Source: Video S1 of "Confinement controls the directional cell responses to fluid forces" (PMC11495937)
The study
The authors let cells migrate in collagen I-coated PDMS microchannels, 200 µm long and either moderately (20 × 10 µm) or tightly (10 × 3 µm) confining, then apply a hydrostatic pressure difference to drive flow, and follow how the cells move.

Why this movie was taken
It is part of the basic comparison of static and flow conditions. It appears to show the moderate-confinement case, judged from file order and channel width. Human HT-1080 fibrosarcoma cells, with no fluorescent marker shown, are seen in transmitted light, in a single panel. The vertical microchannel joins two larger, 2D-like channels at bottom and top. Cells are seeded in the lower one and first migrate without flow towards serum in the upper one. Labels read "Static" and later "Flow", with an arrow pointing up. The flow is probably the 640 µm/s condition (speed in cell-free channels). The printed clock (h:min) runs from 00:00 to 02:40 over 17 frames, about 10 min apart. The scale bar is probably 50 µm.

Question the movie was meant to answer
How does a cell in this channel move before and after flow begins, and do its direction, speed or shape change?

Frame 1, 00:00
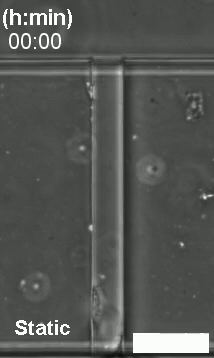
An HT-1080 fibrosarcoma cell has entered a collagen I-coated channel from the seeding side and has settled against one side wall, just inside the entrance. With no flow, its main directional cue is the serum in the chamber at the far end. In other work, these mesenchymal cancer cells grip collagen through integrins, push the front forward by actin polymerisation, and retract the rear by actomyosin contraction. In confinement, ion and water transport across the membrane can also contribute to movement.

The cell is a spindle about 25 µm long and under 10 µm wide, stretched along the wall. This suggests it is adherent and aligned with the channel axis, though one frame cannot show movement or which end leads. It fills less than half of the roughly 20 µm width, which fits moderate confinement. Fluid could therefore pass beside the cell, exposing it to shear as well as pressure, whereas a cell plugging a tight channel would mainly feel a pressure difference. Hazy material nearer the entrance may be part of a second cell, but its outline is unclear.

The experiment will test whether flow toward the serum side, the same direction the cell is expected to travel, speeds it up, stalls it or turns it back.

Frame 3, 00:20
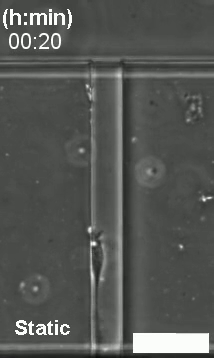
With no flow, the fibrosarcoma cell migrates up the channel toward serum, so the serum-side end leads for now. Its front advances about 35 µm in 20 min, faster in the second half, and the thick body, which probably holds the nucleus, follows by a similar distance. That is roughly 100 µm/h, assuming the 50 µm scale bar.

The front stays active: a thin projection reaches partway across the channel at 00:10 and gives way to a shorter branched one by 00:20, consistent with actin-driven protrusions that are extended and withdrawn. The body still hugs one wall, where integrins probably grip the collagen.

The rear is drawn into a thin tail reaching back toward the entrance, so the cell is now more than twice its starting length. Rear adhesions are probably releasing more slowly than the front advances. The hazy material at the entrance has largely gone; whether it was this cell's rear or a neighbour remains unclear.

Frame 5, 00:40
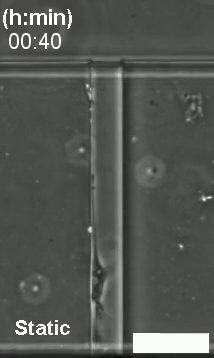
The fibrosarcoma cell first advances, then its body retreats toward the entrance while the channel is still static. By 00:30 it has flattened into a long spindle on the wall, with its front about 25-30 µm farther toward serum, though the thick body has gained only about 10 µm. By 00:40 the body lies about 20-25 µm back, below its 00:20 position, and a thin process still runs up the wall, with dark spots just beyond the earlier front that may mark its tip.

The far adhesions probably held while tension along the stretched cell, resisted by rear attachments, pulled the body back. Loss of grip beneath the body could contribute. The body is now shorter and more irregular, and branched projections extend from its entrance-facing end, suggesting protrusion is at least partly redirected there. A second cell entering is possible, but only one thick body is visible.

Serum therefore biases this cell without fixing its polarity, so a later reversal alone would not prove a flow effect.

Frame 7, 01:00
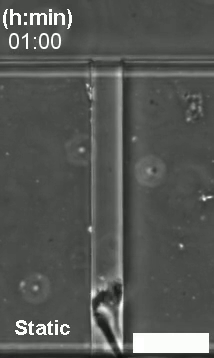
The fibrosarcoma cell pulls in its serum-side process and rebuilds its shape near the entrance, still without flow. By 00:50 the thick body has moved back about another 18 µm and rounded into a compact crescent. A dark spot on the wall, about 25 µm nearer the entrance than the earlier spots, supports reading them as the tip of the process. By 01:00 it is gone, suggesting that the far adhesions released and contraction reeled the process in.

Retreat then gives way to spreading. The cell reaches across to the opposite wall, first by a thin strand and then by a broad, lobed mass that advances roughly 5-10 µm there. A thick arm runs back to the entrance; it may be the cell's own rear or a second cell, since dark material was already there at 00:50.

Spanning both walls probably offers new adhesion sites and, if the cell also fills the channel's height, would leave less room for fluid to bypass it once flow begins.

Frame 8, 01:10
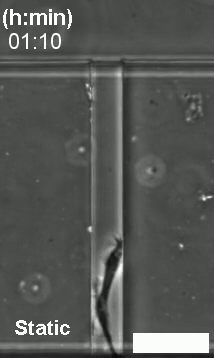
The fibrosarcoma cell re-polarises toward serum and lunges up the opposite wall, still without flow. Its front advances about 25-30 µm in 10 min, faster than the earlier average, and ends in short forked projections that suggest active actin protrusion. The lobe that reached this wall at 01:00 has probably gained enough integrin grip to become the new front, and the broad crescent has been drawn out into a spindle.

The dark material now runs about 80 µm, slanting from the front to a bend near the first wall and on to the entrance. The bend may mark a remaining attachment, with faint material left along that wall. It could also be where a second cell meets the first, and no clear boundary settles this.

The cell no longer fills the channel's width, so the reduced fluid bypass I suggested was temporary. Recovery from the retreat shows that direction can reverse twice without flow.

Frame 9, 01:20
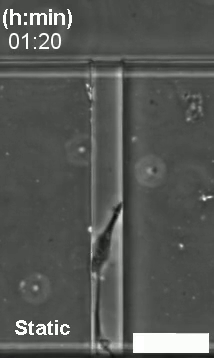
The fibrosarcoma cell keeps reaching toward serum in static medium, but its bulk lags well behind its front. The leading tip moves about 20-25 µm farther up the opposite wall, and the forked end gives way to a single tapered process. Behind it, the thick body, probably containing the nucleus, gains only about 5-10 µm along the channel but swings about 8 µm across it, pressing its rear corner against the first wall, so the cell now bridges both walls diagonally. Grip at both ends probably lets actomyosin tension straighten the cell along this diagonal.

The dark material behind the bend has thinned to a strand about 45 µm long and only a few micrometres wide, continuous with the body and reaching a small looped end at the entrance. This favours my reading of it as this cell's own tail, drained of cytoplasm but still anchored. A second cell could still hold the far end. The stretched cell, roughly 100 µm long, is probably under tension, so its next move depends on which end releases first.

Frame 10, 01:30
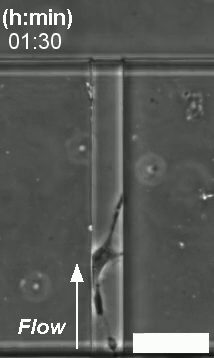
The fibrosarcoma cell holds its position in the first frame labelled Flow, spreading its attachments while its tail gathers up behind. Its leading tip creeps only about 5 µm farther up the wall, while the thick body shortens and shifts roughly 5-10 µm toward the entrance, so the front is drawn out into a long, thin process. A new side projection reaches the opposite wall, giving the body grip on both sides, probably through integrins. The cell is not swept downstream: its adhesions evidently withstand the fluid force so far.

The tail strand has bunched into a dark, blunt swelling about 15-20 µm long, leaving only a faint filament toward the entrance. This probably reflects tail adhesions giving way and the stretched cytoplasm recoiling, although a second cell could form the swelling or the rounded material at the entrance.

Flow may have begun at any point in this interval, and similar retreats occurred without it, so it cannot yet be blamed for the slowing.

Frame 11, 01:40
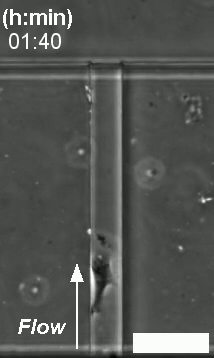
The fibrosarcoma cell draws itself together under flow, losing its long serum-side process and shifting its bulk slightly toward the entrance. Its foremost visible part now lies about 25 µm short of the earlier tip, while the body moves roughly 8 µm against the flow. The tip adhesions probably released and actomyosin contraction reeled the process in; downstream drag alone would not move the body this way.

Behind the body, the tail end stays nearly fixed at the first wall, and the dark swelling and its thin neck become one broad taper. This suggests the body settled into its anchored tail. The faint filament toward the entrance has gone, and a dark object now sits just outside, with no visible link to the cell. It is probably the rounded material seen before, either a neighbour or a shed fragment.

Toward serum, a faint arched margin with dark patches behind it spans much of the channel, probably a thin spreading lamella with ruffles. The cell may therefore be replacing its narrow front rather than abandoning it. A similar retraction occurred in static medium, so flow's role remains unproven.

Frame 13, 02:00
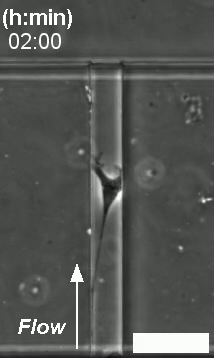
The fibrosarcoma cell surges toward serum with the flow, its fastest sustained run so far. The thick body advances about 20 µm by 01:50 and another 30-35 µm by 02:00, roughly 160 µm/h against about 100 µm/h in the early static run. The body now fills the area where the faint arched margin lay, supporting my reading of that margin as a new lamella.

The cell is Y-shaped: a branched arm leads along the first wall, while the body presses on the opposite one. The smooth, concave edges between these contacts suggest actomyosin tension between integrin adhesions. The tail thins to a strand still attached near the first wall, its visible meeting point shifting only about 10-15 µm, so the cell reaches roughly 90 µm. Faint marks continue behind it along the wall and may be more tail. Dark material also shows at the entrance, well behind this strand, so another cell or a shed fragment is probably nearby.

The branched front and anchored tail argue for active crawling rather than passive drift. Flow may still assist, by pressing on a body that spans the width, but one cell with variable static speed cannot prove it.

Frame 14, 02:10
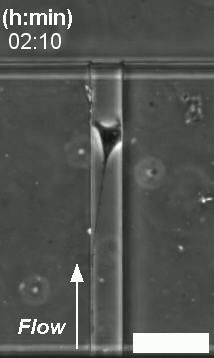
The fibrosarcoma cell keeps surging toward serum with the flow, and its body now catches up with its front. The thick body advances about 33 µm in 10 min, matching the previous interval at roughly 200 µm/h, whereas the leading tip on the first wall gains only about 20-25 µm. The branched arm has been absorbed into a compact, triangular body with a front corner on each wall. Grip on both sides, probably through integrins, would let actomyosin contraction haul the body forward; the smooth concave edges between contacts fit that tension.

The tail thins to a fine strand that now meets the first wall about 30-35 µm farther forward. The rear has not simply peeled away, however: a faint line about 60 µm long continues along the wall behind that point. The cell has probably laid part of its tail, or a residue of it, against the wall, with its end still anchored near the entrance.

The body spans the channel's width, so flow could push on it. The pulled-out tail still argues against free drift, but assistance remains unproven.

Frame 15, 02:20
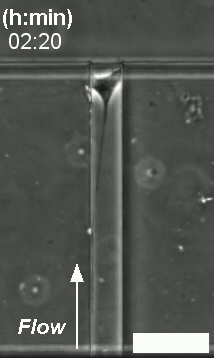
The fibrosarcoma cell nears the serum-side mouth of the channel, still travelling with the flow at close to its previous speed. Its thick body advances about 30 µm in 10 min, roughly 180-190 µm/h, and its leading tip about 35 µm, stopping a few micrometres short of the opening.

The lead has switched walls: the contact on the opposite wall advances about 35-40 µm, against about 25 µm on the first. A thin, irregular front now slants ahead of the body on the leading side, probably a ruffling, actin-driven lamella. Such uneven steering argues for active crawling, since a passively pushed plug would be expected to move more evenly.

The tail remains a long, straight strand, consistent with tension, and meets the first wall roughly 10-15 µm farther forward. The faint line behind has cleared by about 15 µm at its entrance end, suggesting that the rearmost attachment is letting go, but some 50 µm still lies along the wall. If it is all one tail, the cell spans about 150 µm. Three fast intervals now follow flow onset, so assistance is more plausible. A steeper serum cue near the exit is a weak alternative, because flow toward the serum chamber would probably wash serum out of the channel; ordinary persistence remains possible.

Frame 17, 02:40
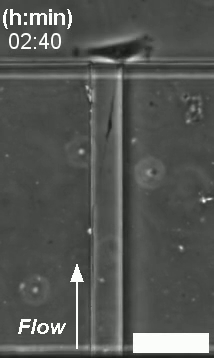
The fibrosarcoma cell leaves the channel into the serum chamber and spreads sideways across the mouth instead of being carried onward by the flow. By 02:30 its front has fanned out about 35 µm wide, with a ruffled lobe at each end, while the rear of the body is still squeezing through. By 02:40 the body lies almost crosswise, about 50 µm long, with forked protrusions at one end. Integrins have probably gripped the newly available surface, letting actin push outward once the walls no longer confine it.

Advance along the channel axis slows to roughly 25 µm in 20 min, probably because protrusion is now lateral and fluid forces should fall where the space widens.

A swelling that formed on the tail by 02:30 then moves about 14 µm back toward the entrance, against the flow. It may be cytoplasm gathering in a stretched, anchored tail or a fragment being left behind. A faint strand runs from it toward the mouth and tilts as the body shifts sideways, so a link is probable, though unresolved at the mouth. Behind it, a faint line still lies along the first wall for about 50-60 µm, so the cell leaves with tail or residue well inside the channel.

Overall, this cell reversed in static medium but travelled fastest under flow, which is compatible with assistance without proving it.

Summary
HT-1080 cells in other work crawl on collagen by integrin grip, actin-driven protrusion and actomyosin contraction of the rear. The shapes here fit that cycle, though no molecules are labelled. Without flow, the cell advanced toward serum along one wall (00:00-00:30), then its body retreated and its long process was reeled in (00:40-01:00). It rebuilt across both walls at 01:00, and by 01:20 had pushed up the opposite wall, trailing a thin tail.

The first Flow frame (01:30) shows it holding on, not swept away. By 01:40 it had lost its long front process while a thin lamella probably formed ahead. From 01:40 to 02:20 it ran toward serum, with bilateral contacts and a taut tail suggesting traction on both walls. By 02:40 it had left the channel and spread sideways, with a swelling on its probable tail and a faint line still along the first wall. I have treated it as one cell; dark material at the entrance, seen far behind it at 02:00, may be a neighbour or a shed fragment.

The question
Partly answered. In static medium, the cell moved in bursts and reversed: its body made little net progress by 01:00 and roughly 35 µm by 01:20. Under flow, its body travelled about 135 µm from 01:30 to 02:40, at roughly 120-200 µm/h during the run from 01:40 to 02:20. Direction became persistent after a pause, with no lasting reversal. Shape changed from a wall-hugging or bent spindle to a two-wall Y or triangle with a trailing tail (02:00-02:20), then a crosswise spread cell outside (02:40).

Frames 00:00, 01:00, 01:30, 02:00 and 02:40 show this. In the study's companion movie of a channel about half as wide, the cell instead turned back against the flow within about 30 min of the first Flow frame and left through the entrance by 03:00. Other work reports that flow nearly halts HT-1080 migration with the flow in tight channels (PMC13308595). Confinement may therefore decide the response, but these are two single cells. Flow here matched the serum direction, and recovery began by 01:10, so one cell cannot establish cause.

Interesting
1. The cell retreated and re-polarised before flow (00:40-01:10). Its polarity may be unstable despite serum, perhaps through competing adhesions. I am confident of the retreat, less so of single-cell identity. Membrane and Rac-activity reporters in many static cells, with and without serum, would test this.

2. The fast run followed loss of the wall-hugging process and establishment of grip on both walls (01:40-02:10). Bridging may improve traction or let flow push on a larger cross-section. The sequence is clear, the mechanism a guess. Comparing channel widths, with flow reversed or absent and with integrin or myosin inhibition, could separate these.

3. A tail swelling moved about 14 µm against the flow between 02:30 and 02:40, while a faint line stayed on the wall behind it. The swelling could be cytoplasm pooling in an anchored tail, a retracting fragment, or another cell. I am confident of it, unsure of its origin. Membrane and nuclear labels would show continuity; longer imaging would show whether it is reabsorbed or left behind.

